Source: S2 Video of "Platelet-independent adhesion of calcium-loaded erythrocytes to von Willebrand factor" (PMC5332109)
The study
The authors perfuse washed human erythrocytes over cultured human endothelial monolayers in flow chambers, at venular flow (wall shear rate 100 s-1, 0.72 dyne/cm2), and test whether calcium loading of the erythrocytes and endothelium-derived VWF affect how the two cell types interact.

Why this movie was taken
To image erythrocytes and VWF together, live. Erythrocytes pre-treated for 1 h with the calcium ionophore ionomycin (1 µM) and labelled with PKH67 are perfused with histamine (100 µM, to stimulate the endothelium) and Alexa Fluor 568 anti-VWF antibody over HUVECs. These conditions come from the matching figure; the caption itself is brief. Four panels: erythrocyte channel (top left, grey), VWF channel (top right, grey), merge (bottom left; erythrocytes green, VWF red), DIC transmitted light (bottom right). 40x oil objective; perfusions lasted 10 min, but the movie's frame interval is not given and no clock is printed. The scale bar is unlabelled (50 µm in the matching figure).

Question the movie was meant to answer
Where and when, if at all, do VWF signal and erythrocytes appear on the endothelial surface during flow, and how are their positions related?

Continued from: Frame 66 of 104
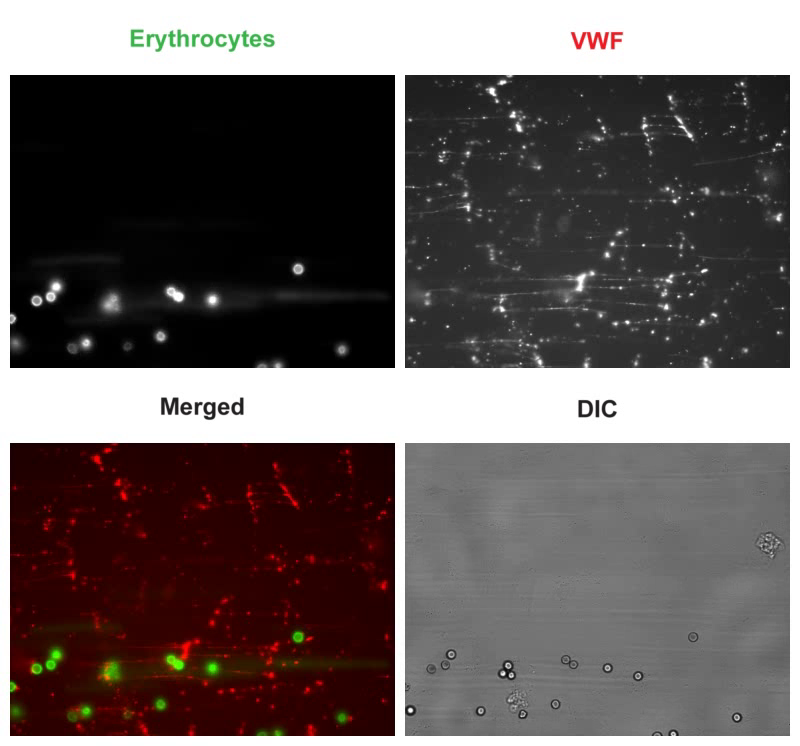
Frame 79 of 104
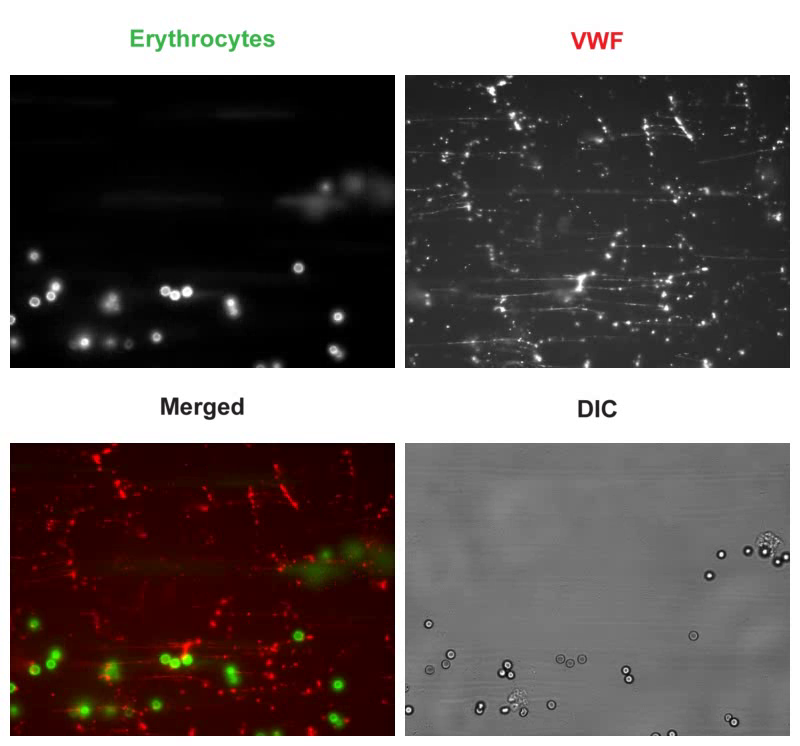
The endothelium is now gathering erythrocytes into groups, both around the VWF hub and near a dying cell, and held cells rise from about nineteen to about thirty. Along the hub lane, erythrocytes hold for several frames, then slip left abruptly: one joins the pair against the hub as a trio, and another slides into a cell that keeps its place, forming a touching pair upstream. All five then barely move. This stick-slip is what breaking and re-forming bonds would produce, with VWF strings or contact with held neighbours as the new stops.

Near the upper dying cell, six erythrocytes collect one after another, mostly on its downstream side. Their blurred PKH67 places them above the focal plane, so the dying cell probably raises them into the flow, on its own sticky membrane or on VWF out of focus. The newest smears in PKH67 but stands still in the DIC view taken just after, so it apparently stops as we watch.

The VWF network changes little overall, and its upper rows stay nearly bare. One string close to these cells starts to blur while the rest stays sharp, perhaps because it is being lifted. The dying cell is therefore a second capture site, but not clearly one without VWF.

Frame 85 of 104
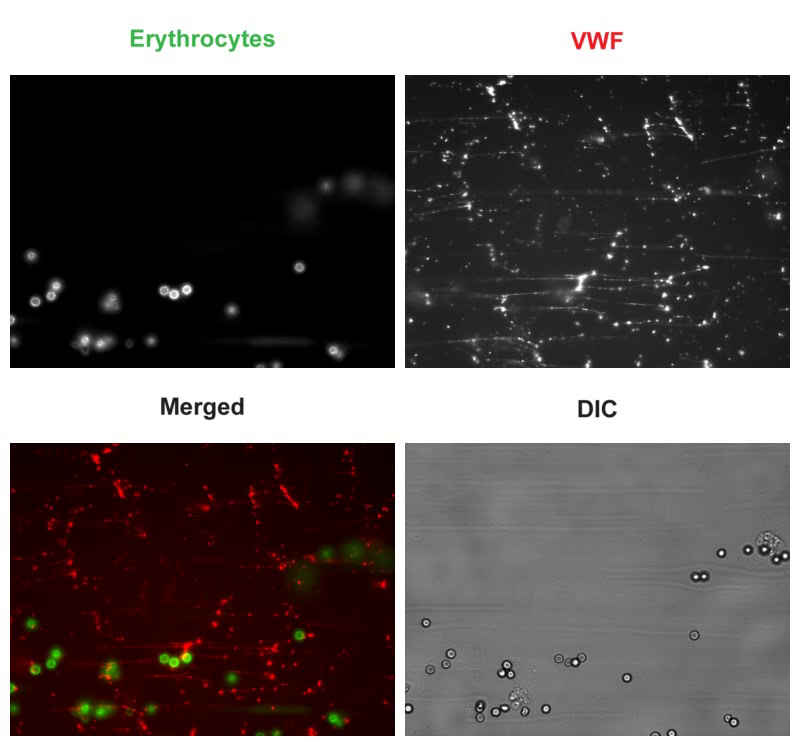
Adhesion is now turning over: the endothelium still gains erythrocytes, but flow also strips some away, so the held number stays near thirty. The touching pair upstream of the hub loses one cell by the next frame, while its partner slips slightly left and holds. Another erythrocyte touches down just below the upper dying cell and is gone one frame later, so neither a string nearby nor a held neighbour guarantees lasting capture.

Gains favour existing groups. Two erythrocytes lodge by the lower dying cell, and another slips nearly half a diameter toward it. Downstream of the upper dying cell, the cell that had just stopped shifts about half a diameter and holds. A newcomer later touches it, and the pair swings into line with flow, as cells would if they pivot on a tether or on each other. A fourth refractile body reaches the hub trio only in the latest DIC view, so its retention is unknown.

The VWF network is essentially unchanged, so bond failure and renewal, probably not new VWF release, drive this turnover. Growth beside held cells also fits erythrocyte-to-erythrocyte contact or locally slowed flow.

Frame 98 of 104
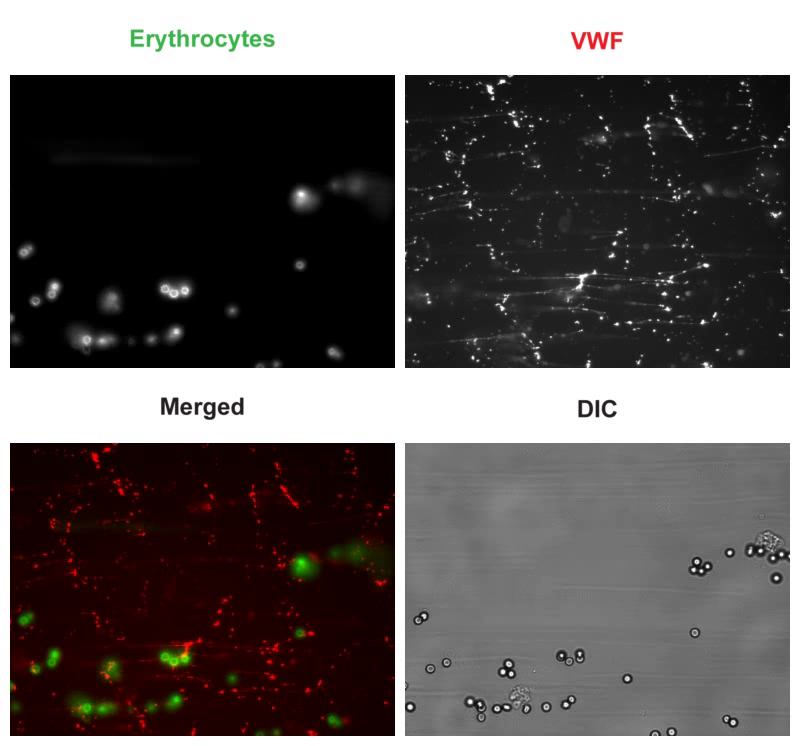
Capture again outpaces detachment: the endothelium now holds about forty erythrocytes, almost all the gain coming beside cells already held. Downstream of the upper dying cell, the pair grows to three and four, drops one and regains it. Another pair assembles one cell at a time upstream of the lower dying cell. A lone erythrocyte far downstream shifts left by most of a diameter as a partner appears, perhaps through collision.

At the VWF hub, the uncertain fourth erythrocyte was lost by the next frame, but others soon lodge against the trio. Some are refractile in DIC with blurred PKH67 and overlap held cells, so contact between erythrocytes may add to VWF-linked anchoring. Locally slowed flow could also favour grouping.

Another downstream erythrocyte loses most of its DIC contrast in one frame step while its PKH67 rises slightly, as expected if haemoglobin that absorbed the label's light had leaked out. It is probably a retained ghost.

Most VWF scarcely changes and its upper rows remain nearly bare, so growth of clusters does not require visible new VWF. The string beside the growing cluster, however, blurs further while other beads sharpen, probably because it lifts off the surface. Drag on cells held by it would do that, though the tether itself is not resolved.

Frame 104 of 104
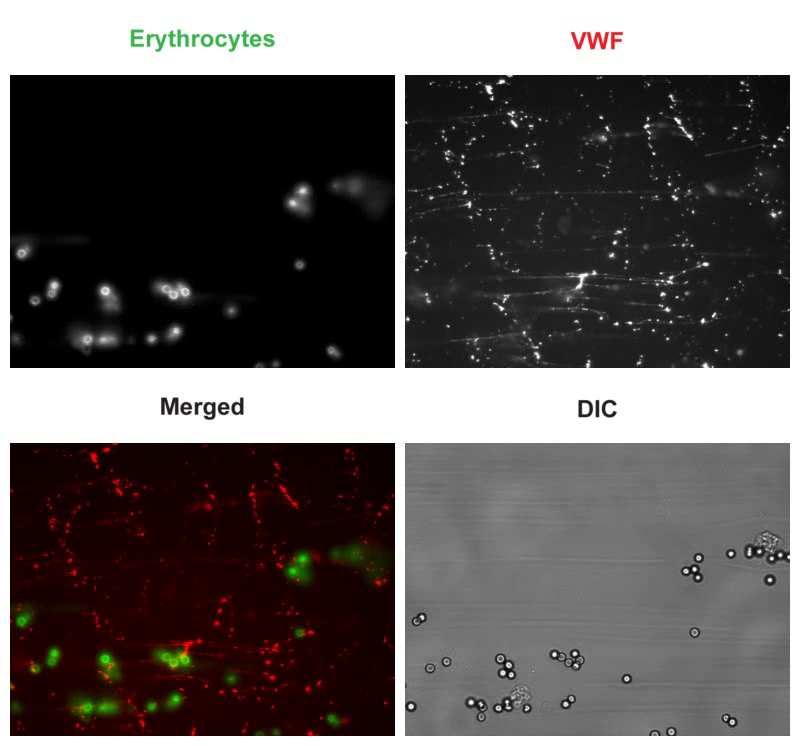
The endothelium is still gathering erythrocytes, now a little over forty, and the groups behave as flexible assemblies held against flow. One more cell lodges against the hub group, and a cell that had sat over a neighbour slips off to the group's downstream edge and stays. Another joins the trio between the hub and the lower dying cell, its sharp PKH67 ring placing it nearer the surface than its blurred neighbours.

Downstream of the upper dying cell, four erythrocytes repeatedly change arrangement without leaving. Such pivoting fits tethers or cell-to-cell contacts that yield but do not all fail together. The VWF string beside them stays blurred and tilted, as if raised from the surface.

A single cell just upstream of the lower dying cell is not lost but changes state. Its DIC contrast collapses to a faint ring in one frame step, while its PKH67 stays in place and brightens by about half. Sudden haemoglobin loss fits both changes, leaving an adherent ghost; a focus shift does not, because its neighbours keep their contrast.

The VWF network is nearly constant. Overall, VWF display preceded adhesion, and some capture lies beside strings, but bare VWF-rich rows and the dying-cell clusters show that their positions match only partly. The movie supports VWF-linked capture without proving that VWF bears the load.

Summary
Endothelial cells store VWF and, when stimulated by histamine, are known to release it. Flow can then unfold anchored multimers into strings. No clock is shown, so times are frame numbers. At first (frames 1-3) the monolayer showed only sparse puncta, probably autofluorescent, since they were there before antibody and faded after it came. A haze at frame 4 suggested that antibody, and probably histamine with it, was arriving. Local VWF patches appeared at frames 5-6, with strings along the flow axis clear by 7-9. Through frame 33 the endothelium built up beads, cross-flow rows and spanning strings, by continued secretion, slow labelling or both.

Ionomycin-treated erythrocytes began streaking past at frame 34, and the first were held at frames 36-37. About eleven were held by frame 51, eighteen by 64, thirty by 79 and a little over forty by 104. They stopped abruptly, slipped, regrouped and sometimes detached, as expected of bonds that break and re-form under drag. Bound VWF signal rose only about a fifth meanwhile, so adhesion mostly used surfaces already in place.

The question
The movie answers this partly. Timing is clear: VWF signal appears at frames 5-6 and strings by 7-9, well before erythrocytes arrive (34) or are held (36-37). This order partly reflects late erythrocyte arrival.

Position is only partly matched. Erythrocytes gather beside the VWF hub and its strings (frames 51-104). Twenty-five near-surface stopping places lay a median 1.7 µm from visible VWF, against 3.4 µm for random points in the same region, a modest enrichment because neighbours are not independent. Others lodge at dying cells or where little VWF is visible. VWF-rich upper rows stay nearly bare. DIC streaks show similar traffic there, but PKH67 streaks are rarer, so fewer erythrocytes may have passed close to that surface.

VWF-linked capture is therefore supported, but causation is untested here, with no untreated erythrocytes and no VWF blockade. The study's companion movie supplies the first control. With ionomycin and histamine together, countable bodies rose from about 20 to nearly 200. They reached about 50 with ionomycin alone and hardly changed with untreated erythrocytes. Calcium loading is thus needed there, and stimulating the endothelium amplifies it. In other work, stressed erythrocytes bound endothelial VWF strings, and heparin or ADAMTS13 reduced erythrocyte-VWF binding [PMC6053440].

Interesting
1. Erythrocytes accumulate around two dying cells, mostly downstream of the upper one (frames 67-104). One VWF string there blurs while the rest sharpens, perhaps lifted by held cells. Exposed phosphatidylserine, this string or disturbed flow could hold them. In the companion movie, erythrocytes also collect at such bodies without histamine, so stimulated VWF release may not be required. Annexin V labelling or blocking, VWF blockade and inert beads of similar size would separate these.

2. New erythrocytes often lodge against held ones, and groups rearrange without dispersing (frames 79-104). Held cells may recruit others through direct adhesion, shared VWF or local slowing of flow. I am confident of the grouping, but not of the mechanism. Compare arrivals with chance, add VWF-cleaving ADAMTS13 after groups form, and perfuse non-adhesive cells past them.

3. At least three held erythrocytes lose DIC contrast within about one frame step while keeping their PKH67 outline (frames 55, 87 and 102). In the last two PKH67 brightens as contrast falls, as expected when absorbing haemoglobin escapes, so lysis in place is likely and focus is a poor explanation. This would matter because free haemoglobin can affect endothelium. Absorbance imaging at 415 nm and effluent haemoglobin assays would test it.

